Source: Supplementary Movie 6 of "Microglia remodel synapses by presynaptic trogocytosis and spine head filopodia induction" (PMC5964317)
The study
The authors image microglia, the motile glial cells of the brain, together with neuronal structures in mouse hippocampal tissue, to test what microglia do at developing synapses.

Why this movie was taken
It is the mutant counterpart of a wild-type movie. The organotypic hippocampal slice comes from mice lacking the complement receptor CR3, which is normally expressed on microglia. Microglia carry tdTomato (red). CA3 neurons were infected with a virus carrying cytoplasmic iRFP, which labels the presynaptic boutons of their Schaffer collateral axons in CA1 (called blue in the paper; cyan in these frames). Single view, light sheet microscopy in CA1. The paper gives 1 frame per 90 s for this type of imaging and sessions of 2–3 h; the interval for this file is not stated separately. No clock or scale bar is visible in the frames checked.

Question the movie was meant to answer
How do microglia without CR3 and the labelled presynaptic material behave relative to each other over time?

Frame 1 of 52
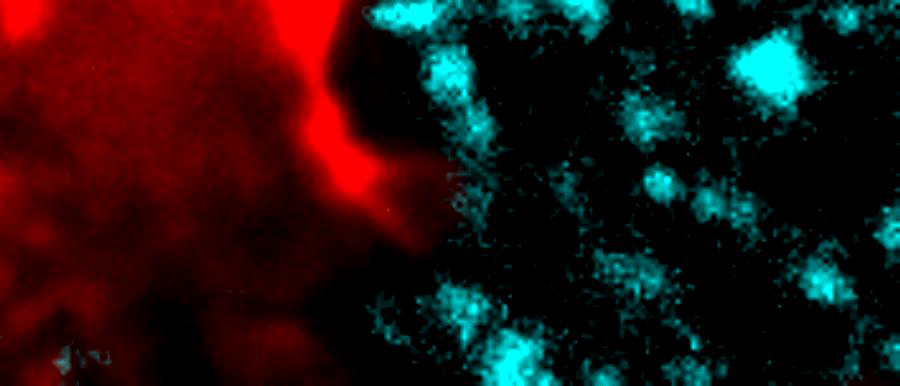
A microglial process lacking CR3 is reaching into a field of Schaffer collateral boutons, the presynaptic swellings where CA3 axons contact CA1 neurons. Microglia continually extend and retract actin-driven processes to survey their surroundings. In the developing visual thalamus, complement deposited on synapses is recognised by microglial CR3, and losing the receptor reduces uptake of presynaptic material. Whether hippocampal microglia need CR3 in the same way is less certain. This movie can show whether mutant processes still move, touch boutons and take up their cytoplasmic iRFP, although one mutant cell needs the wild-type comparison.

At the start, the tdTomato-filled process narrows from a thick trunk and ends in a fainter, splayed tip, probably thin protrusions probing the neuropil. The tip lies close to a row of weakly iRFP-positive swellings, probably boutons along one axon, but in a single view this proximity does not prove membrane contact. Other boutons differ widely in brightness, reflecting their volume, viral expression or depth. The diffuse tdTomato beside the process is probably out-of-focus microglial material, and its enlarged part contains no distinct iRFP inclusion. A few faint iRFP specks overlap tdTomato haze elsewhere, but could lie above or below the cell. No uptake can be inferred yet.

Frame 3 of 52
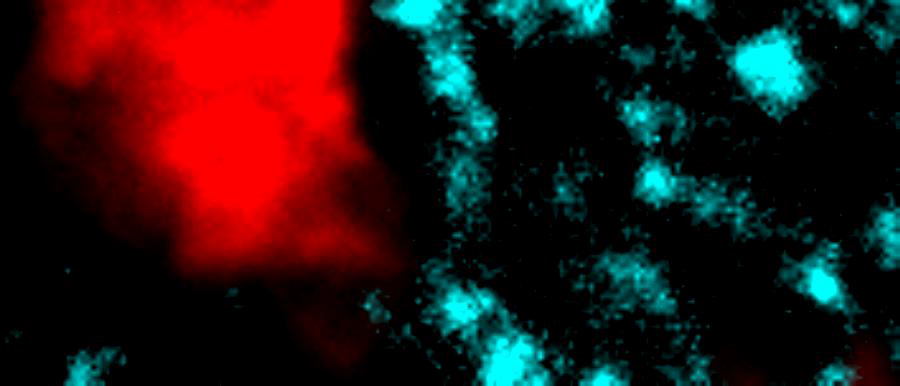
The microglia lacking CR3 is reshaping quickly: within two frames, about 3 min if the 90 s interval applies, its narrow process gives way to a broad, tdTomato-filled mass. A wide sheet appears first. Its far side then draws back while a thick lobe pushes down alongside the bouton field. The boutons hold their positions, so a shift of the whole slice is unlikely; the cell probably flowed into the imaged plane by actin-driven protrusion, bringing in a larger part of its body or a thick branch. The diffuse tdTomato that filled the area beside the process has largely cleared, consistent with mobile out-of-focus cytoplasm of this cell.

A faint extension briefly overlaps a dim bouton in the nearest row, then withdraws. That bouton is still in place afterwards, so this looks like a passing probe, if they touched at all, without removal. Loss of CR3 therefore does not abolish motility here, and no distinct iRFP inclusion is visible inside the cell, though bright tdTomato could mask a weak one.

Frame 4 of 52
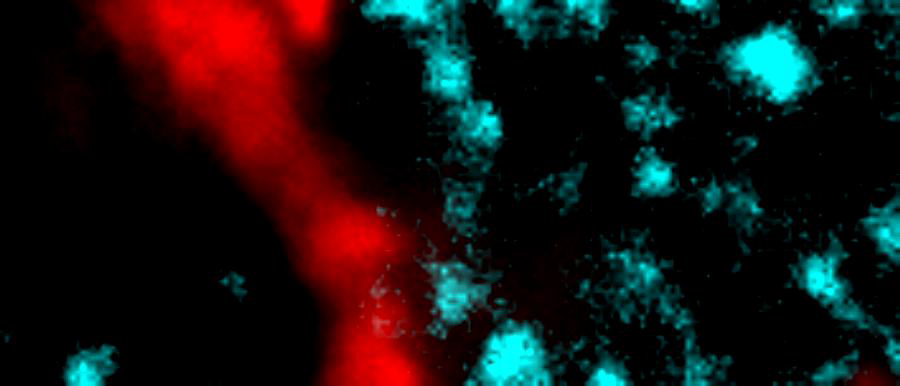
The microglia lacking CR3 turns its broad mass into a long process that now runs beside the bouton row and out of view. The mass empties within one frame (about 90 s if that interval applies), leaving a dimmer shaft, two tdTomato-rich swellings farther along and a short second stump near the trunk. Actin-driven extension with cytoplasm flowing into the new branch is the likely cause, although part of the process could have swung in from another depth. Such rapid loss makes the earlier idea that this was the cell body less likely; a thick, mobile branch fits better.

Faint iRFP specks now overlap the process near its swellings. At least one dim speck lay about there before the process arrived, so the cell has probably moved over or against existing presynaptic material; this is not evidence of engulfment. The neighbouring boutons stay in place, the nearest slightly dimmer, within normal flicker. Without CR3, the process can still come close to boutons.

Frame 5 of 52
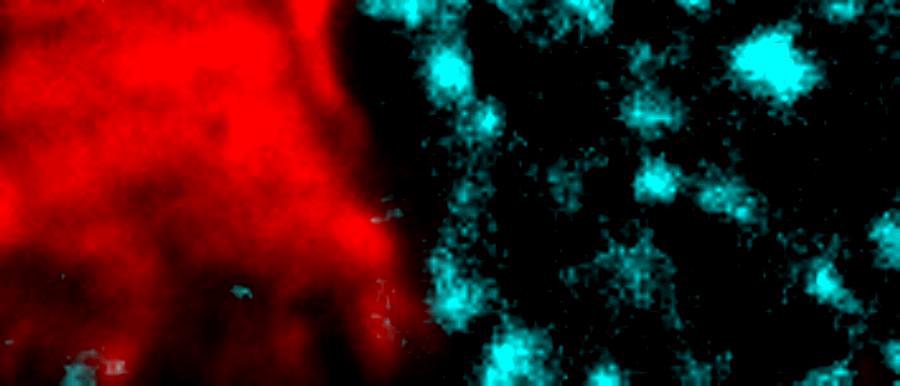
The microglia lacking CR3 spreads again, this time away from the main bouton field. Within one frame, tdTomato fills neuropil that was empty, as a broad, uneven sheet with dim gaps and short finger-like projections at its far edge. This resembles a ruffling lamella driven by actin, but such a sudden gain could also be a thick part of the cell moving up or down into focus. The boutons barely move, so the slice itself has not shifted. A broad sheet also appeared before frame 4, so the cell body cannot be ruled out as firmly as I suggested there.

Meanwhile, the process beside the bouton row dims and tapers, probably partly withdrawing. The iRFP specks it overlapped stay roughly in place instead of travelling with it, which argues against uptake. The spreading side now reaches an isolated bouton, where a small iRFP patch overlaps tdTomato; this is new proximity, with contact or engulfment unproven.

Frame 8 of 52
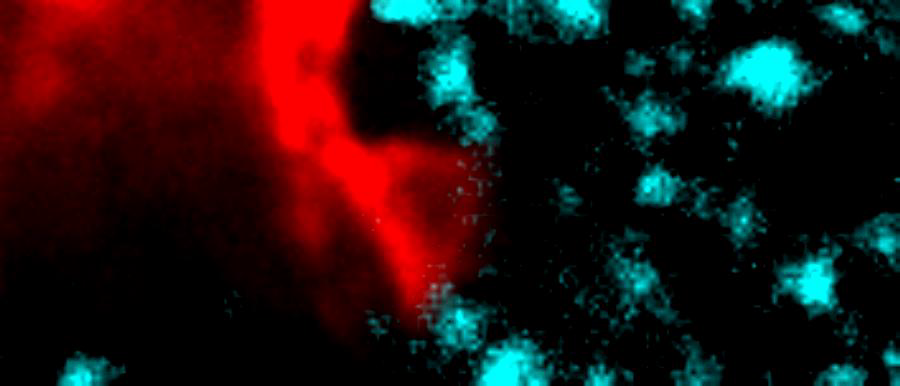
The microglia lacking CR3 pulls back its broad sheet and sends a process into the bouton row, its closest approach so far. The sheet first collapses into a blunt lobe, which then merges back into a mass near the trunk. As that mass fades to haze, the slender process beside it thickens, then lengthens within one frame to a tapered tip at a bouton. A faint veil spreads from its side over a dim bouton in the row. Actin-driven extension fed by cytoplasm from the retracting part would fit, though movement through depth could contribute.

The isolated bouton that the sheet overlapped reappears intact and in place, so that encounter removed nothing visible. The dim bouton under the veil is now reduced to specks, but tdTomato may be masking it; its fate will show once the veil withdraws. Two small dim spots in the trunk exclude tdTomato, perhaps vacuoles or organelles, and contain no distinct iRFP. Mutant microglia can evidently approach boutons; uptake remains unshown.

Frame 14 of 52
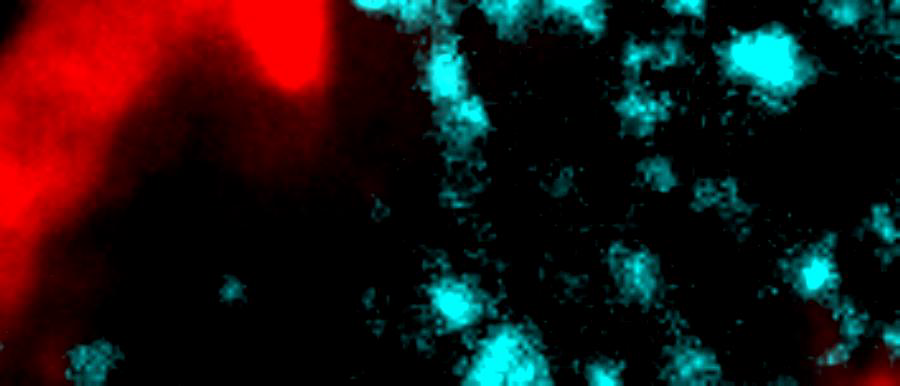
The microglia lacking CR3 goes through another extend-and-retract cycle, and the boutons it approached are left standing. The process that reached the row withdraws to a blunt stump within one frame, along with its veil. A slender process regrows toward the row over frames 11 and 12, then shortens again by frame 14. Meanwhile a broad tdTomato veil fills the neuropil away from the row, then clears abruptly, leaving a thick branch farther off. Repeated actin-driven probing would explain this, though movement through depth probably contributes to the sudden sheets.

The veil's withdrawal answers the question from frame 8: faint iRFP is still present where the dim bouton lay, so masking probably explained its apparent loss. The isolated bouton, overlapped again in frames 9 to 12, stays in place but looks dimmer afterwards; no iRFP leaves with the retreating cell, so flicker or a focus change is as likely as partial uptake. New tdTomato beside boutons on the opposite side of the field may be another branch or a second microglia.

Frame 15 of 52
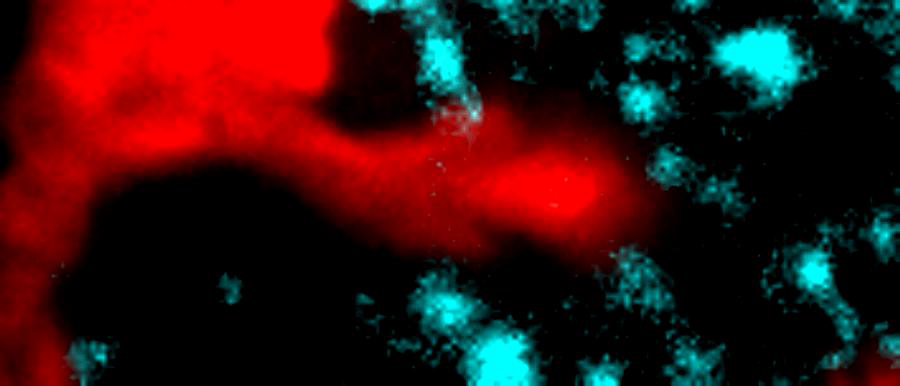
The microglia lacking CR3 now reaches right across the bouton row, its deepest entry into the presynaptic field so far. Within one frame the blunt stump becomes a broad tdTomato-filled mass, and a thick arm runs from it through the gap between two boutons, ending in a swollen tip beyond the row. Actin-driven extension with cytoplasm flowing forward into the tip is likely, although an arm already lying above or below could have moved into focus.

The arm overlaps the lower end of the upper bouton pair, where iRFP and tdTomato now coincide and the iRFP looks weaker. This could be contact, partial wrapping or simple overlap in depth. The faint iRFP in the gap and a dim speck beyond it are also covered, leaving only tiny points, too small to call inclusions. As in frame 8, masking may explain the loss, so withdrawal of the arm will be the test. Neighbouring boutons show only a slight common shift, with no sign of being pulled toward the cell.

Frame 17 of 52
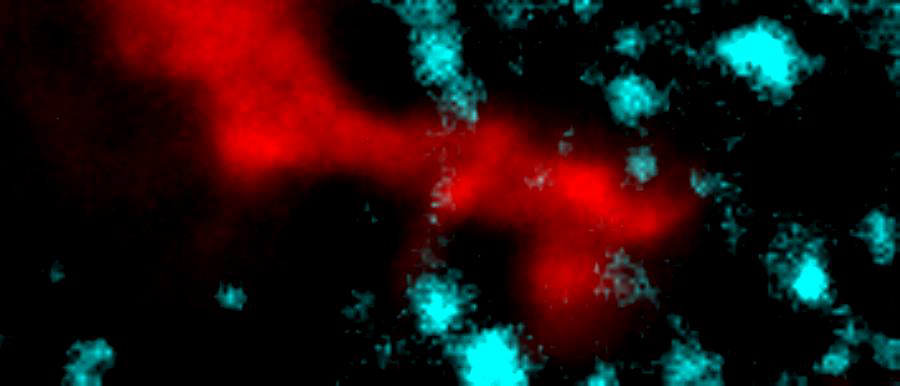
The microglia lacking CR3 keeps its arm in the presynaptic field and remodels it into a fork. The arm first lengthens and bends along the far side of the row, with tdTomato-rich swellings suggesting cytoplasm moving into it. By frame 17 that branch has partly withdrawn, while another points toward a weak bouton farther into the field. The broad mass on the cell's opposite side thins and then clears abruptly, so the cell may be redirecting its volume, though movement through depth remains possible.

The arm's partial shift begins to answer frame 15's test: iRFP returns at the lower end of the upper bouton pair and in the gap, favouring masking over removal. A speck over the arm stays nearly in place as the swellings change, resembling overlapped presynaptic material more than moving cargo. The dim bouton beside the lower branch survives overlap. A weak bouton near the other tip seems slightly closer to the arm, but flicker or depth could explain that. Uptake remains unshown.

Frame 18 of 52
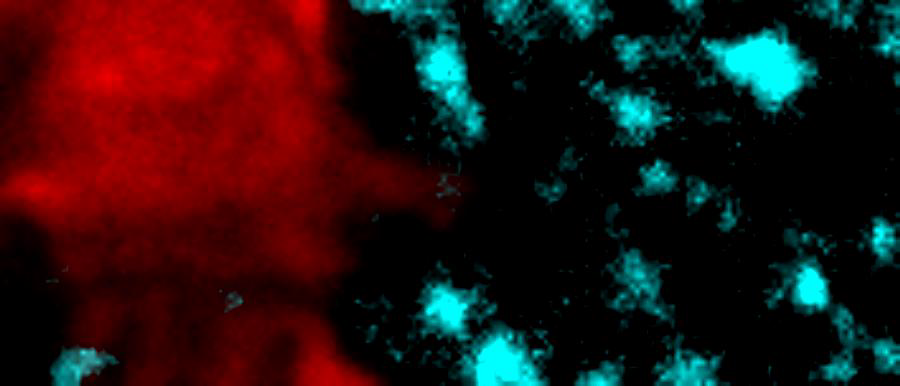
The microglia lacking CR3 abandons the presynaptic field and fills the neuropil on its other side instead. Within one frame the whole forked arm disappears, leaving a faint, tapered stub at the bouton row, while a broad tdTomato sheet with uneven, finger-like lower edges takes over that side. Cytoplasm could be draining from the arm into the sheet, but so abrupt an exchange also suggests different parts of the cell moving through the imaged depth.

The departure completes the test begun at frame 15. The speck that lay over the arm remains where it was, as does the dim bouton beside the lower branch, and the lower end of the upper bouton pair is clearly labelled again. These structures were overlapped without visible removal; a few faint specks in the gap are missing, within flicker. The weak bouton near the other tip moves only with a slight common shift, so it was probably not pulled. The isolated bouton is covered again by thin tdTomato and keeps nearly all its signal.

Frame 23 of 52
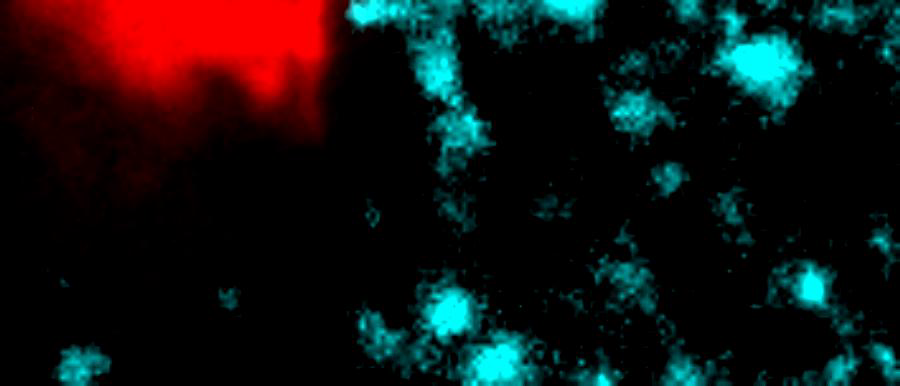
The microglia lacking CR3 makes one more brief probe of the bouton row, then gathers into a compact mass near its trunk. The broad sheet first draws away from the row, and by frame 20 a tdTomato-rich, forked process reaches the gap beside the upper bouton pair. One frame later it is replaced by a thick, blunt lobe. A dim branch then crosses the neuropil away from the row and disappears, leaving short fingers on the mass. Fast actin remodelling probably drives this, while the intense tdTomato suggests a thick branch or the cell body entering focus; an inclusion there could be hidden.

With the cell withdrawn, the isolated bouton is intact and brightens in frame 22 before dimming again, so its weaker signal after frame 14 was probably masking or flicker rather than partial uptake. A tiny speck repeatedly overlapped nearby also stays. iRFP below the upper pair becomes clearer, perhaps through axonal movement or focus. These encounters again leave no visible loss.

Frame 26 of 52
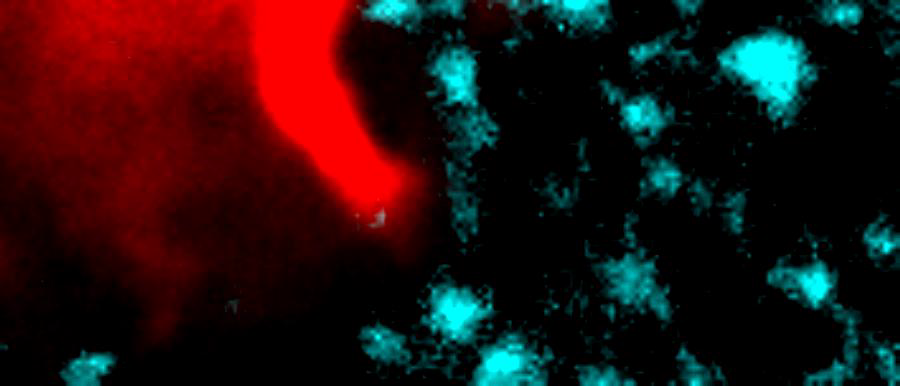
The microglia lacking CR3 sends a thick process back toward the bouton row, its tip now meeting a tiny iRFP speck in front of the row. The compact mass first rounds into a lobe and shrinks. A separate, faint tdTomato patch then appears between it and the row, and one frame later a solid, curved arm fills much of that path. The isolated patch suggests part of the branch was already nearby at another depth, so the sudden arm is probably actin-driven extension combined with movement into focus.

The speck lay at this spot before the arm arrived, so its overlap with the tip is a new encounter with existing material, not an inclusion carried by the cell. Contact is possible but unproven. A tdTomato veil also passes over the upper bouton pair in frame 25 and largely clears, leaving both boutons in place; the lower one had dimmed before the veil came, arguing against removal. Diffuse tdTomato, probably out-of-focus cytoplasm, refills the other side.

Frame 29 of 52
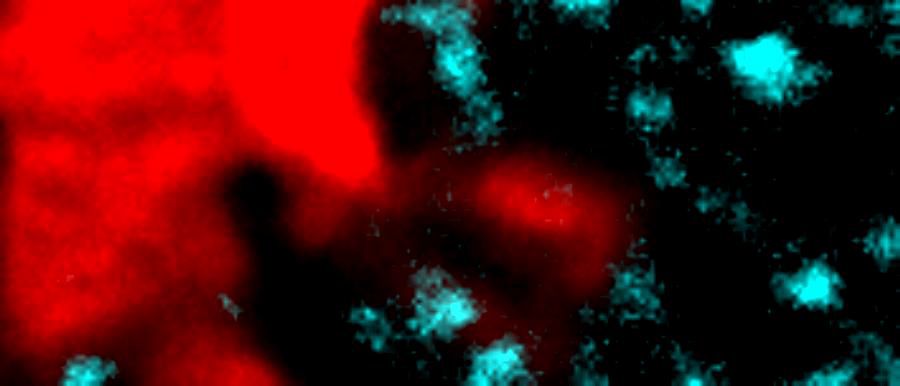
The microglia lacking CR3 probes the presynaptic field again while spreading broadly on its other side. The arm first thins into swellings, and a tdTomato veil runs from it down to the lower boutons. One frame later the veil has mostly cleared and a sheet is advancing from the trunk. By frame 29 the sheet fills most of that side, and a hooked, tdTomato-rich branch lies beyond the bouton row, joined to a thick lobe by only a faint bridge. Both sides expand at once, so cytoplasm is not simply shuttling between them; actin-driven extension plus movement through depth fits better.

The dim bouton under the veil loses signal, then recovers once uncovered, again favouring masking. The specks over the hooked branch lay there beforehand, so they are not evidence of cargo. The speck at the former arm tip fades to points in place. iRFP below the upper pair also weakens, but mostly before the bridge arrives, so axonal movement or focus is likelier than removal.

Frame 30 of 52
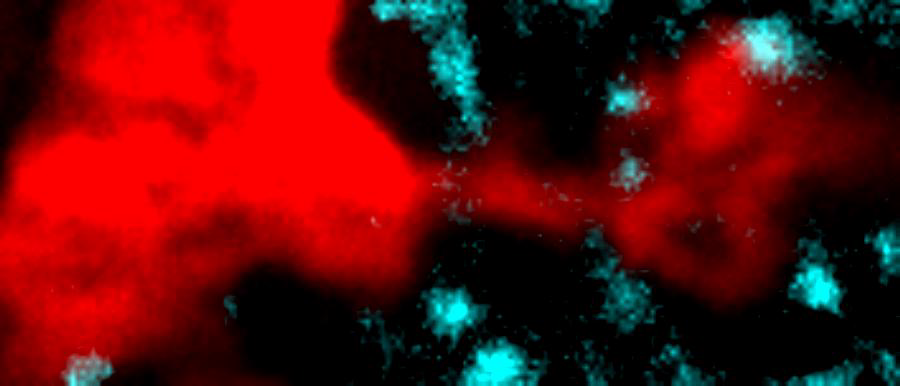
The microglia lacking CR3 now reaches deep into the presynaptic field, farther than at any earlier point. Within one frame the faint bridge thickens into a continuous process, supporting the view that the hooked branch belongs to this cell. Beyond the row it opens into a mesh-like, probably lamellar ending that touches or overlies the field's brightest bouton. Actin-driven spreading with forward cytoplasmic flow is likely, though part may have entered from another depth.

For the first time, boutons seem displaced locally: the two weak ones shift toward the trunk, the lower by about twice its largest earlier step, with a tdTomato-rich lobe between them and the brightest, while boutons farther away barely move. The lobe may be pushing them. However, bright tdTomato hides iRFP, so cover on one side could mimic much of the shift of the upper weak bouton and the brightest; the lower weak bouton's shift is too large for that, but axonal movement or a depth change could look similar. A dim pair of iRFP patches under the mesh is reduced to specks, probably masked, displaced or flickering, and withdrawal will be the test; no distinct inclusion is visible.

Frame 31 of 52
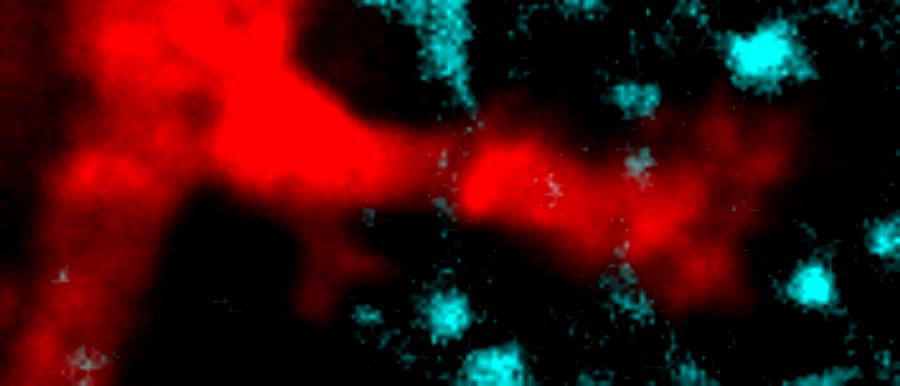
The microglia lacking CR3 is consolidating: its broad sheet narrows to a thick branch that still overlaps the isolated bouton, while the process into the presynaptic field thickens. A tdTomato-rich swelling now sits just beyond the bouton row as the mesh-like ending thins, so cytoplasm may be draining back toward the trunk, though movement through depth could contribute. A short, faint side branch also appears beneath the trunk lobe.

The brightest bouton emerges intact as the ending draws away. The weak boutons move only partly back as the lobe beside them fades, the upper by about half of its shift and the lower by about a quarter. This partial reversal fits release after a push, but unmasking or axonal movement would also give it. The dim iRFP pair has not recovered even where tdTomato is thin, so its loss stays unresolved. Specks over the process become clearer, but fainter points lay there before; the speck in the narrowed branch may likewise have been unmasked. Neither shows uptake.

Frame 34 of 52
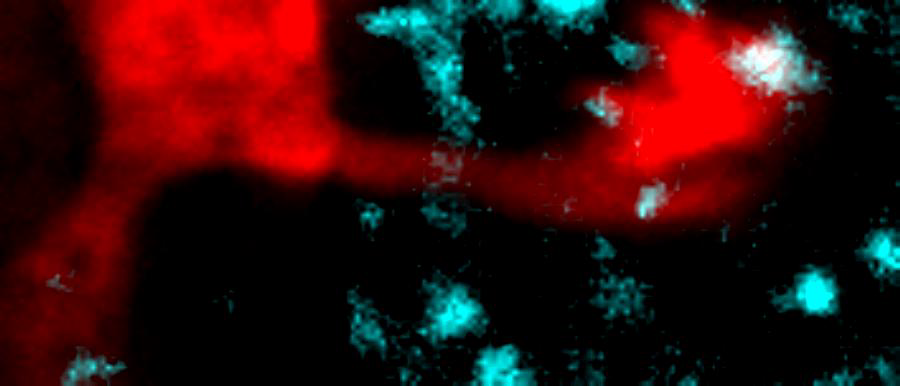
The microglia lacking CR3 pushes on through the presynaptic field and reaches the brightest bouton. Its process first thins and lengthens past the weak boutons, then thickens and hooks toward the bright one. By frame 34 the shaft has dimmed and tdTomato is concentrated at the tip, suggesting actin-driven growth with cytoplasm flowing forward. The tip now overlaps much of the bright bouton, which keeps its signal, so contact is plausible and removal is not shown.

The lower weak bouton is the strongest candidate yet for an interaction. It stays within the process, looks sharper there, and shifts away from its upper partner, which moves toward the trunk while distant boutons hardly move. The process may be pushing, wrapping or beginning to take up this material; because it predates the contact and could lie at another depth, engulfment remains unproven.

The dim iRFP pair lost under the mesh at frame 30 stays missing even at frame 32, when little tdTomato covers it, so masking alone does not explain its loss; displacement or a depth change could. The isolated bouton reappears intact.

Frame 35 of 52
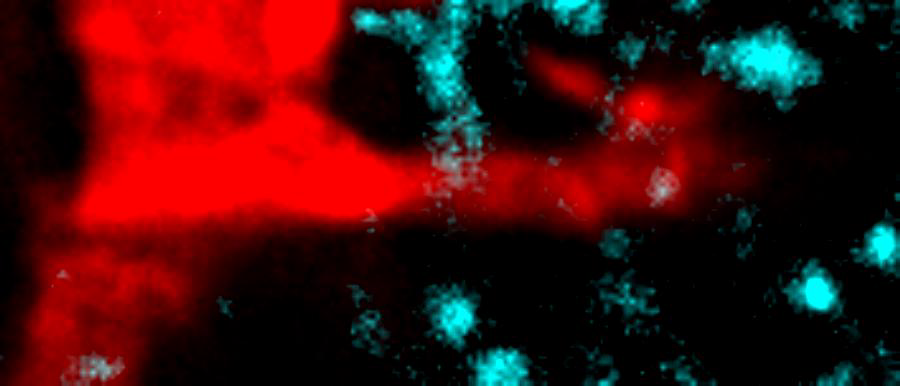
The microglia lacking CR3 lets go of the brightest bouton and draws its volume back toward the trunk. Within one frame the tdTomato-rich tip shrinks to a small spot and a short, apparently detached rod, while a thick, wedge-shaped mass fills the base of the process. Actin-driven retraction with cytoplasm draining backward fits this reversal, although the base brightens so abruptly that movement into focus probably contributes. The rod is more likely a branch linked at another depth than a severed fragment.

The brightest bouton is uncovered intact and in place, so even this close approach removed nothing visible. The lower weak bouton, the strongest candidate at frame 34, still overlaps the dimmed process but shifts only slightly, and not toward the trunk as cytoplasm retreats. That weakens the case for uptake, though wrapping or adhesion remains possible. Its upper partner fades to scattered specks, some outside the tdTomato, so masking is not the whole explanation; flicker or a depth change could be, and later frames must show whether it recovers.

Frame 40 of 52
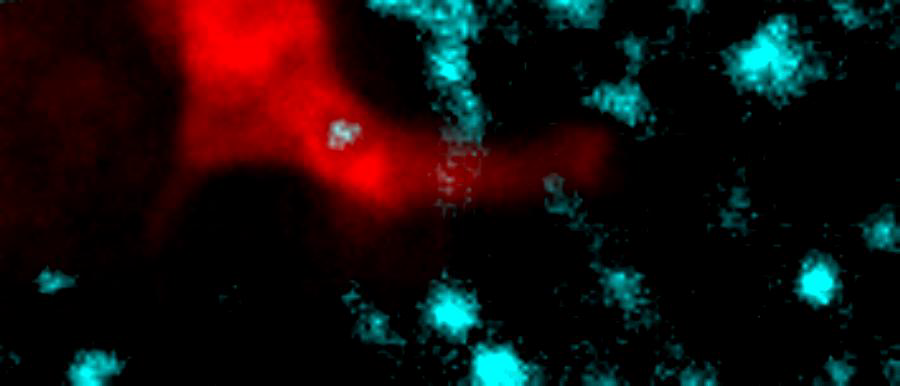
The microglia lacking CR3 now gives the first real evidence that it may have taken presynaptic material. The process twice spreads a rounded, hollow-looking ending against the brightest bouton, collapsing to a small ball in between, as actin-driven cups or ruffles might. The lower weak bouton, unclear for one frame, then lies nearer the trunk and brightens at the process edge, strongest in frame 39. One frame later that spot is empty although the cell has uncovered it, so masking cannot explain the loss, and a compact iRFP spot sits inside the tdTomato-rich base.

Partial engulfment (trogocytosis) followed by rapid inward transport fits best, which would mean CR3 is dispensable for this event. The final jump, however, crosses nearly a third of the view in a single frame, so the spot's identity is inferred. Dense tdTomato in the base through most of frames 35 to 39 could also have hidden a spot already there, and overlap in depth remains possible. Frame 35's case against uptake now looks premature.

The brightest bouton, the upper partner and the isolated bouton all reappear uncovered, and the dim pair lost at frame 30 is faintly back, so most contacts still removed nothing visible.

